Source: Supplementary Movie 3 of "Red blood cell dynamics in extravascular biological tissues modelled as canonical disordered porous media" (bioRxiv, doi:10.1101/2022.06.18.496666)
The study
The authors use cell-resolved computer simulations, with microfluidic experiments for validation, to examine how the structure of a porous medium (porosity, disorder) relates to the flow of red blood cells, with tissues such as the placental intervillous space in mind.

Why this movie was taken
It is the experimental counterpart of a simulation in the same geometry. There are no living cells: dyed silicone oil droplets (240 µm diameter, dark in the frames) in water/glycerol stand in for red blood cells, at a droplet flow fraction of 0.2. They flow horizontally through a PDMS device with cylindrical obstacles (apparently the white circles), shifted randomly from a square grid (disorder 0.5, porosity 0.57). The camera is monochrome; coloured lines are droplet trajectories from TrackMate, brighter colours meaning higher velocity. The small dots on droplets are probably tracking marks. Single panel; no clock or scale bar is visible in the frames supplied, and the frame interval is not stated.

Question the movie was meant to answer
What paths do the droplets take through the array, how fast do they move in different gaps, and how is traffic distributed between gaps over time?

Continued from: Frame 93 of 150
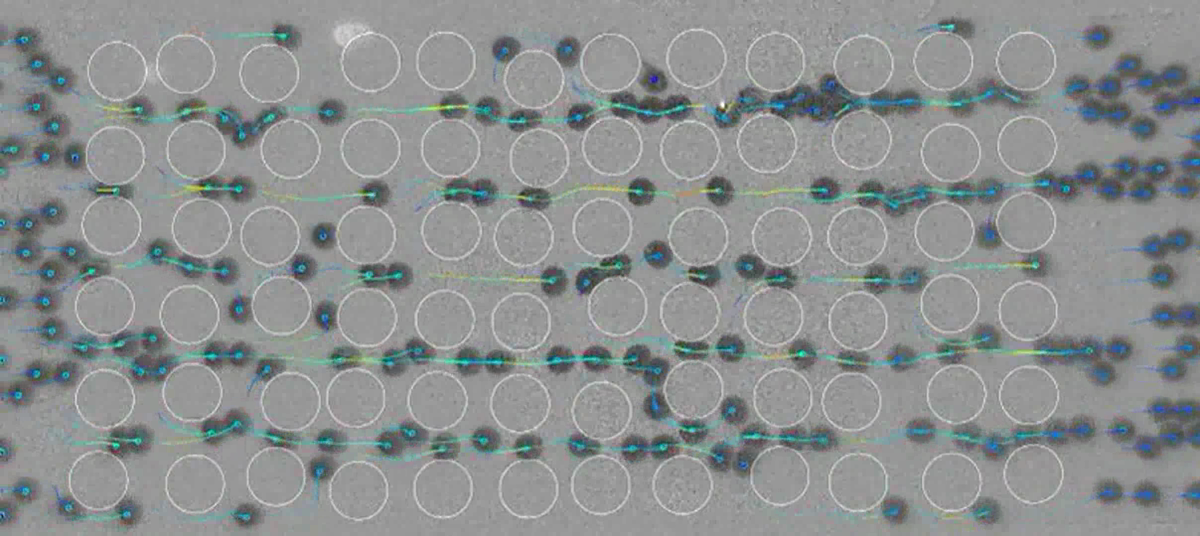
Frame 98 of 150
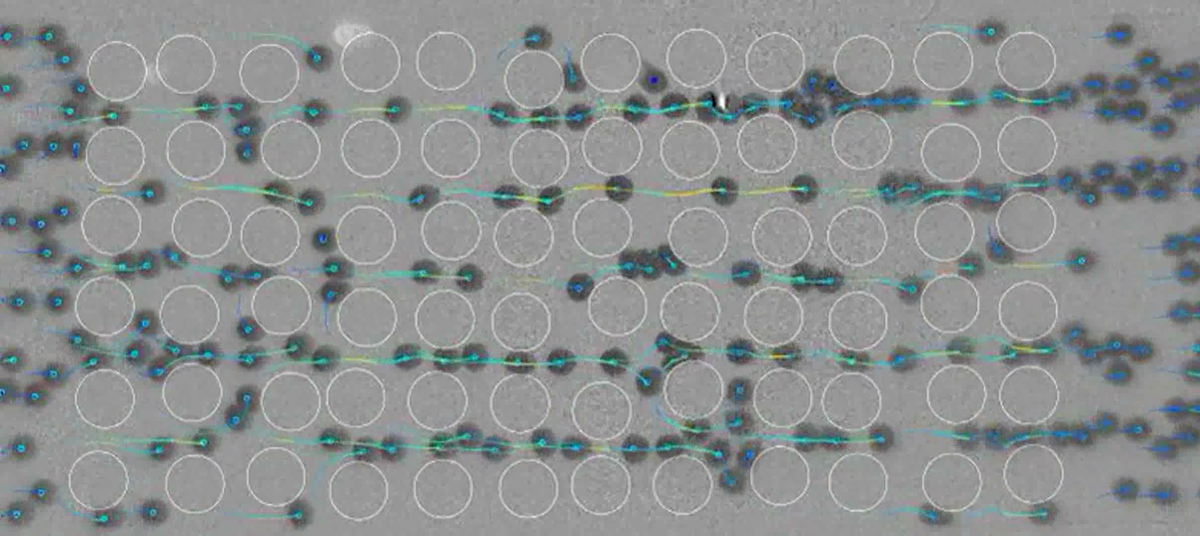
The lane-four junction reverses one expected choice, showing that arrival side biases a droplet's branch without fixing it. The droplet paused on the cylinder's upstream face, last in the touching train, does not follow the others down. Instead it flattens between the cylinder and a neighbour above, stretches over the top and stays in lane four, while the droplet behind turns down. Near the dividing streamline, contact and the neighbour's disturbance of the flow probably tip the balance.

Below, the train's leader climbs slowly on toward lane four, and the second droplet of the train slides under the cylinder to the mouth of the same cross-gap. Neither has entered lane five's file, so the opposed gaps around this cylinder can cancel exchange as well.

Beside lane three, the undecided droplet begins edging under its cylinder as two arrivals press in behind. Near the inlet, two droplets sink from lane one, and the opposed gaps between lanes three and four persist. The stalled droplet above lane one remains fixed.

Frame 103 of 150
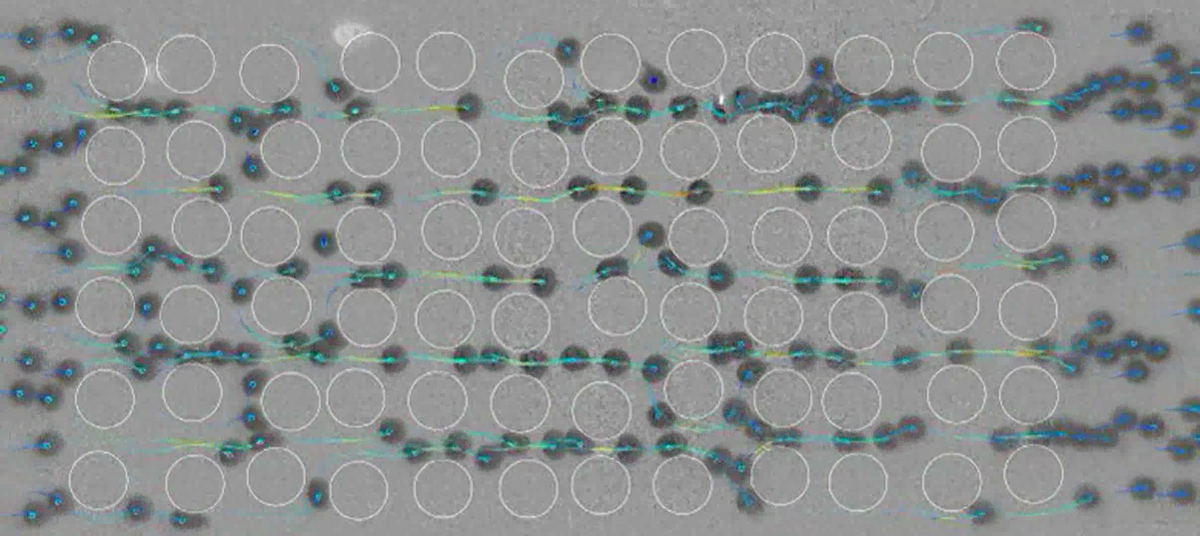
The stagnation point beside lane three splits its queue of three. The leader flattens under the cylinder and runs on along the lane, the middle droplet stays pressed against the upstream face, and the rearmost turns up into the cross-gap ahead of it. Branch choice therefore need not follow arrival order: the last droplet, behind its waiting neighbour, was probably deflected over the dividing streamline. The climber's brief fast trail may reflect a tracking mix-up while they touched.

Below, the second droplet of the train stops short of the climb at the mouth of the cross-gap and drifts back toward lane five, as the third comes under the cylinder and turns up beside it. Even reaching a cross-gap does not settle the route. At the lane-four junction, one droplet sinks and the next slows on the same cylinder, undecided.

Around the low-set cylinder, one droplet rejoins lane one while its follower begins descending. The stalled droplet above lane one remains fixed.

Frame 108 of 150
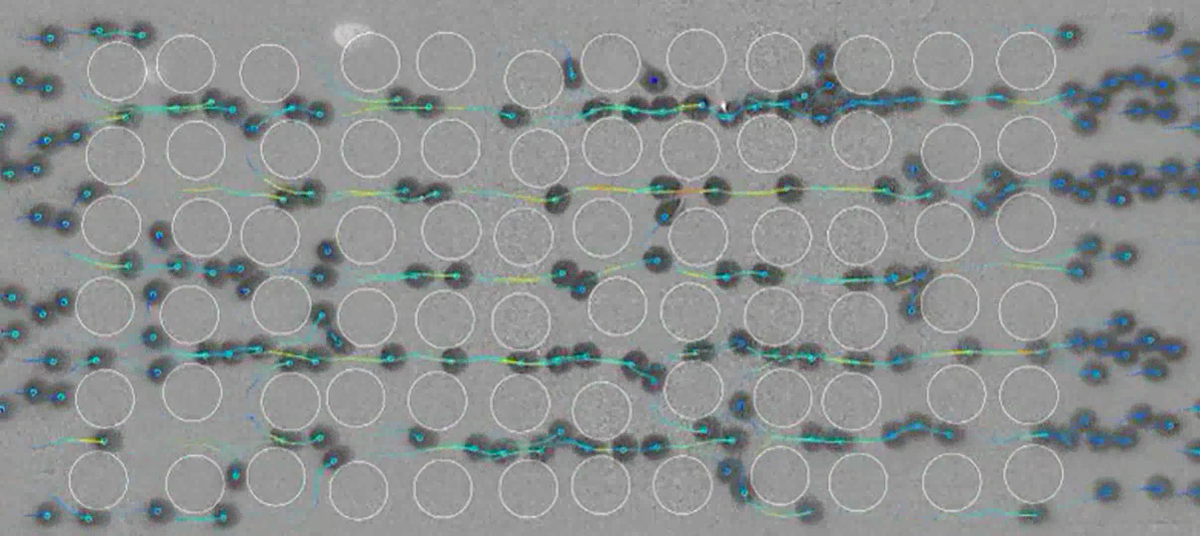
The droplets trade places at waiting sites, so being first to a branch does not secure it. Near the inlet, the droplet waiting at the foot of the upward gap from lane four is nudged back toward that lane as its follower passes beside it and climbs. This resembles the lane-three queue, and contact is again probably what shifts them across the dividing streamline, although a flow fluctuation could contribute.

Beside lane three, that queue is resolved: the middle droplet slides under the cylinder, the rear one elongates as it squeezes into lane two behind passing traffic, and a new arrival takes the waiting spot.

At the lane-four junction, the undecided droplet passes over the cylinder and stays in lane. Just downstream, the slow climber enters lane four, while of the two behind it one rejoins lane five and the other continues up.

Near the outlet, a droplet sinks slowly from lane three. The stalled droplet above lane one remains fixed.

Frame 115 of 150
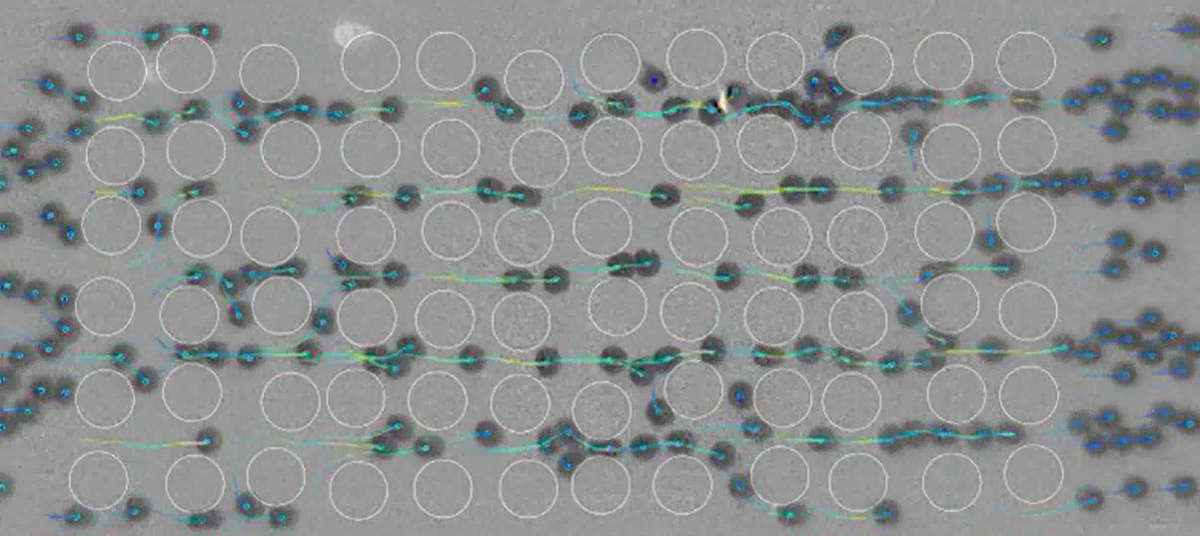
Lane three both regains and loses droplets near the inlet. A climber coming up from lane four and a slower droplet sinking from lane two meet at its edge, and the climber flattens into the lane first. That climber had itself turned down from lane three one gap upstream and circled beneath the cylinder, so its arrival is a return rather than a gain. Just upstream, two droplets climb from lane three toward lane two while others descend toward lane four. Direction thus probably follows the pressure difference at each gap, not one value for the whole lane.

The droplet nudged from the upward gap has lost its turn: it flattens past the cylinder and is carried off along lane four, and a new droplet takes its place in the gap.

Lane two feeds both neighbours near the outlet, with one droplet climbing toward lane one and another sinking toward lane three in the next gap. Between lanes three and four there, one descender reaches lane four with another behind it, so that gap is reused.

At the low-set cylinder, a pair splits, the leader heading beneath and the follower upward. Beside lane three, the diverted droplet joins lane two and the waiting one stays in lane. The stalled droplet remains fixed.

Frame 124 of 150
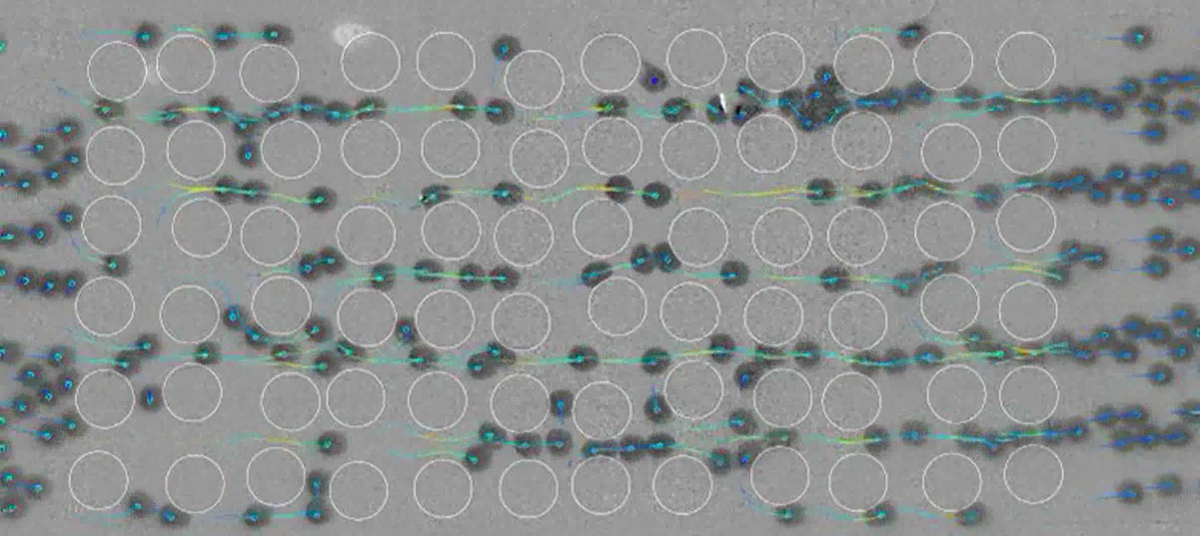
Lane one's crowding just upstream of its narrowest pinch, between two facing cylinders, is near its peak. Droplets have bunched here since the first frames; now six or seven pack two or three abreast, moving at roughly 60% of the lane's mean speed. They leave downstream in file; one has also escaped upward to the upper edge, and the next edges only slightly into the cross-gap above. The pinch is about 0.6 of a droplet's apparent diameter, so the need to deform probably limits discharge.

The slow side trips noted near the outlet finish: one droplet rises into lane one, while others sink into lanes three and four, so those gaps are delayed routes rather than traps.

Near the inlet, the climber joins lane three and another takes its place. One gap downstream, a lane-four droplet turns upward but almost stops as its companions pass beneath, so leaving the lane does not guarantee quick transfer. The lower edge also returns traffic, with a droplet climbing toward lane five.

Around a cylinder between lanes four and five, one droplet climbs upstream and others descend downstream, repeating the opposed exchange. The stalled droplet above lane one remains fixed.

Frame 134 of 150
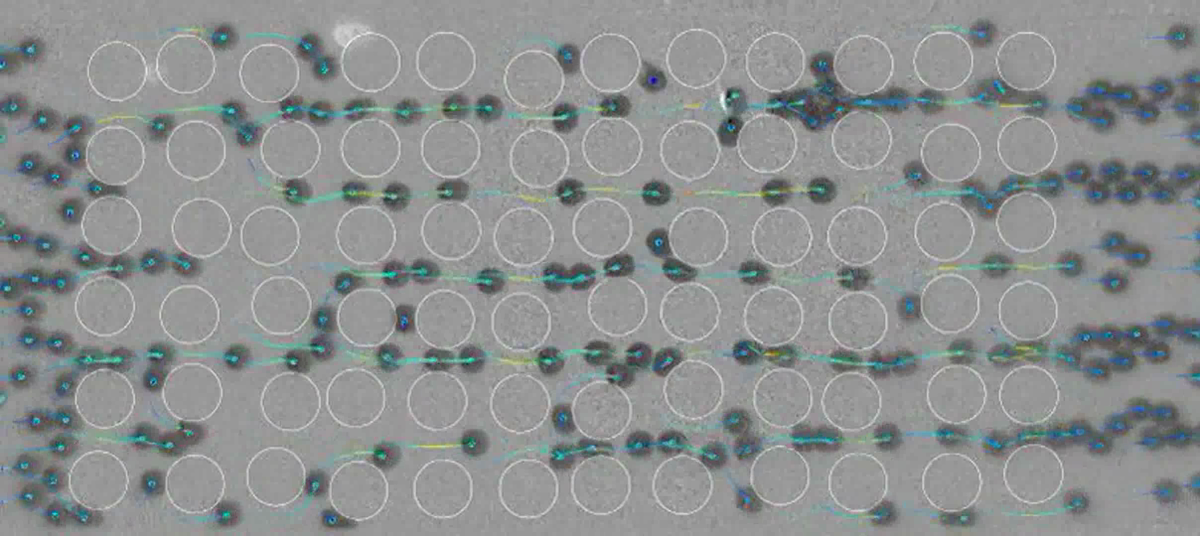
The stagnation point beside lane three sorts a touching trio into alternating branches: the leader bends beneath the cylinder, the middle droplet is pushed up into the cross-gap, and the last flattens and follows the leader. Contact seems to be what lifts the middle droplet over the dividing streamline, since it starts climbing as its follower closes in beneath.

Between lanes five and four, a climber reaches the cylinder's crest but is held under passing lane-four droplets, flattened, while another climbs behind. A descender on the downstream side rounds the next cylinder's underside without yet entering crowded lane five. Full lanes thus probably delay entry from both sides.

The lane-one jam persists, its uppermost droplet now farther into the cross-gap above. Just upstream of it, another droplet leaves the lane and settles into the mouth of the gap below, where no earlier descent was seen, perhaps because the packed lane ahead slows those that would pass.

Near the inlet, side routes deliver: one droplet sinks into lane two, one climbs into lane three and another into lane five, each with a follower. The stalled droplet above lane one remains fixed.

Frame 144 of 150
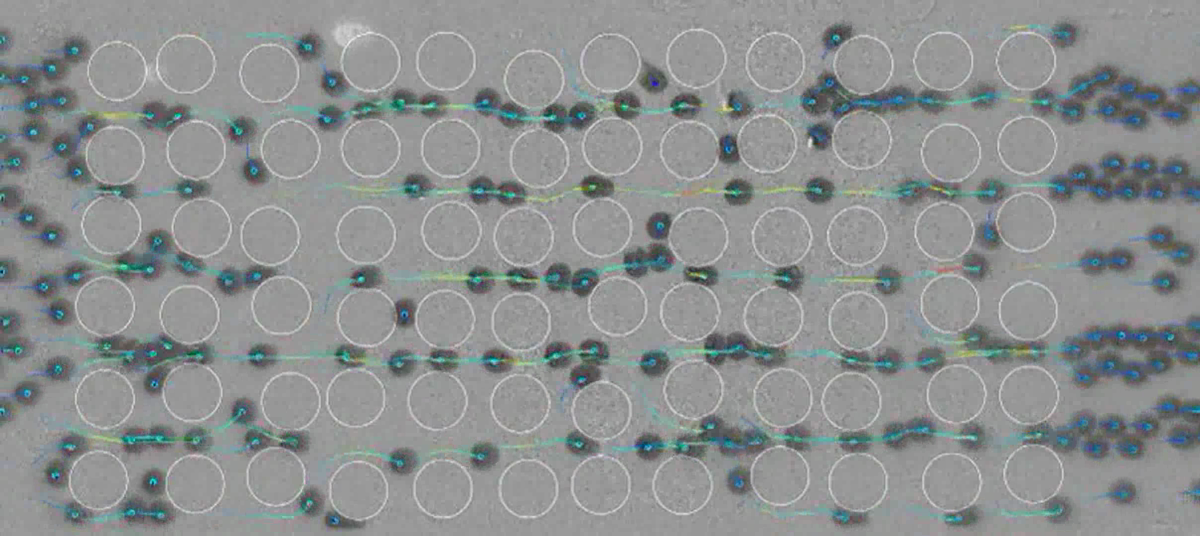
The lane-one jam sheds droplets both ways through the cross-gaps. Its uppermost droplet climbs clear of the top obstacle row while another sinks toward lane two, so fewer are packed at the pinch. A crowded exit may raise resistance enough to favour these slow side routes. But earlier droplets climbed the same upper gap when lane one was less packed, so fixed geometry probably opens this route and crowding at most sets its timing. Just upstream, the droplet in the mouth of the next gap down creeps only a little further in.

Between lanes five and four, the climber held at the crest never stays in lane four. It rounds the cylinder and descends to lane five as its follower nears the crest, repeating the detour.

Beside lane three, the diverted droplet inches upward while the next flattens beneath the cylinder and another takes the waiting spot.

Near the outlet, a slow descender joins lane four. Near the inlet, the lane-four droplet that turned upward remains nearly stopped between two cylinders, as does the stalled droplet above lane one, so long residence is confined to a few sites.

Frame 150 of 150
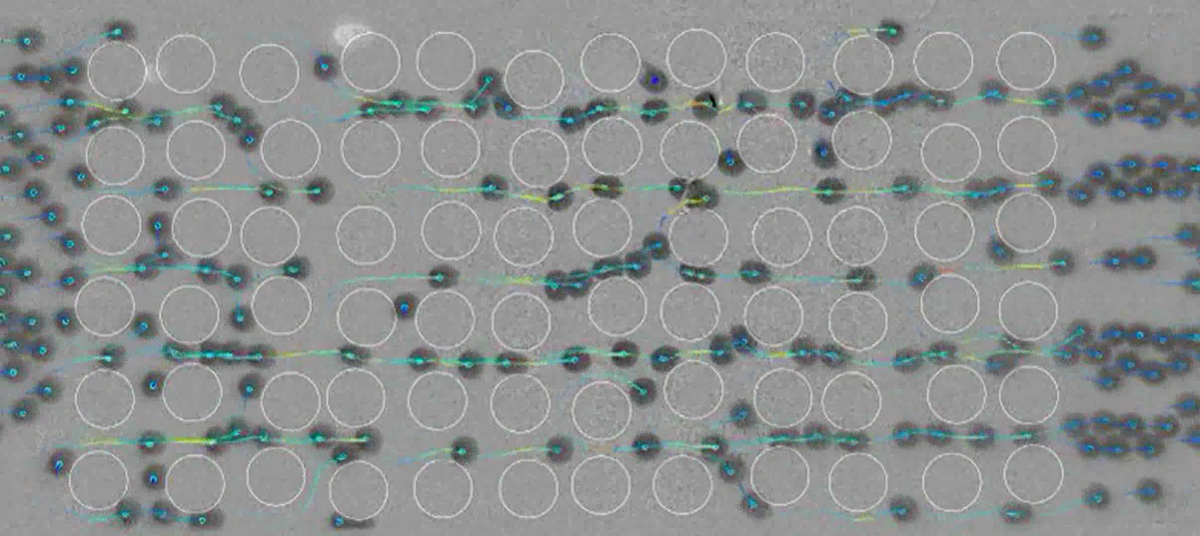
The stagnation point beside lane three still feeds two lanes as the movie ends. The diverted droplet creeps up, deforms at the edge of lane two and then slips in quickly ahead of an arriving one, probably because the faster lane flow takes it over once it protrudes. Of the touching pair behind it, the leader bends beneath the cylinder and stays in lane three while its follower rises into the vacated gap, with a file backing up behind. Geometry thus sets the junction, and neighbours probably set each turn.

The droplet that escaped the lane-one jam speeds along the upper edge, whereas the one sinking toward lane two barely advances, so the two relief routes differ in speed. Lane five likewise sheds droplets both up and down, and the next climber below lane four rounds its cylinder and turns back down.

Near the inlet, one droplet joins lane two and another turns down from lane three. Lane two now holds about a third fewer droplets than early in the movie without slowing, so it is probably being fed less. The stalled droplet above lane one never moved, and about half of the cross-gaps never passed a droplet: the side traffic uses a fixed subset of gaps.

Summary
Flow drives the droplets, inert stand-ins for red cells, through a fixed array of cylinders along five main lanes, joined by slow side routes. Traffic was already established at frame 1. The broad pattern persisted, but lane two thinned by about a third from its early level without slowing. About half of the 66 cross-gaps never passed a droplet. In the gaps used repeatedly, completed crossings kept one direction throughout. Many side trips were loops: near the inlet, droplets left lane three, circled beneath a cylinder and climbed back through the next gap (six followed, frames 30-142). Climbers from lane five reached lane four's edge and descended again (frames 18, 53, 93, 144), and some lane-four descenders climbed back (frames 24-38, 78-104). At the stagnation point beside lane three, droplets repeatedly divided between climbing to lane two and flattening beneath the cylinder (frames 18-150). Lane one was crowded at its narrowest pinch from the start, most heavily around frames 110-130, and emptied somewhat by frame 150. One droplet above lane one stayed fixed throughout.

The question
The movie answers much of the question. Most droplets follow lanes, while fewer use a fixed subset of cross-gaps. Droplets advance about half a droplet diameter per frame at lane pinches, a quarter in the wider parts of lanes, and a tenth in cross-gaps. The 240 µm diameter gives a length scale, but speed per second needs the frame interval, and some very fast trails at merges may be tracking errors. Traffic is uneven and intermittent. In the companion simulation of red cells in an ordered array (Movie 1), no cell crossed between lanes. In the simulation of this disordered geometry (Movie 2), cells used 29 of the 32 cross-gaps that droplets used fully or almost fully. Disorder therefore probably opens the side routes; how far crowding shapes them needs runs at other flow fractions.

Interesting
First, contact seems to decide branches: a follower climbs before the droplet waiting ahead (frames 103, 108), and a middle droplet is pushed aside (frame 134). Red cells that linger at a microfluidic bifurcation are also governed by contact with neighbours and wall, and a neighbour can push them across the separating line, yet no effect on local haematocrit partitioning was found there at low haematocrit [PMC11480766]. I am moderately sure for droplets, less for cells. Compare isolated and paired droplets released at matched positions, then deformable red cells.

Second, counting crossings would overstate transfer, because the same droplet often crosses down and back around one cylinder. Residence times may also have a long tail. In the intervillous space this might create oxygen-depleted pockets. The loops are clear; the stall could be stagnation or adhesion, and its relevance to placenta is speculative. Follow single droplets from inlet to outlet, reverse the flow and change surface wetting.

Third, the crowded pinch in lane one sheds droplets through cross-gaps (frames 134-150), perhaps limiting blockage. I am unsure, because the upper gap was also used when the lane was less packed, so geometry alone could do this. Vary flow fraction in the same array and map pressure with simulations.

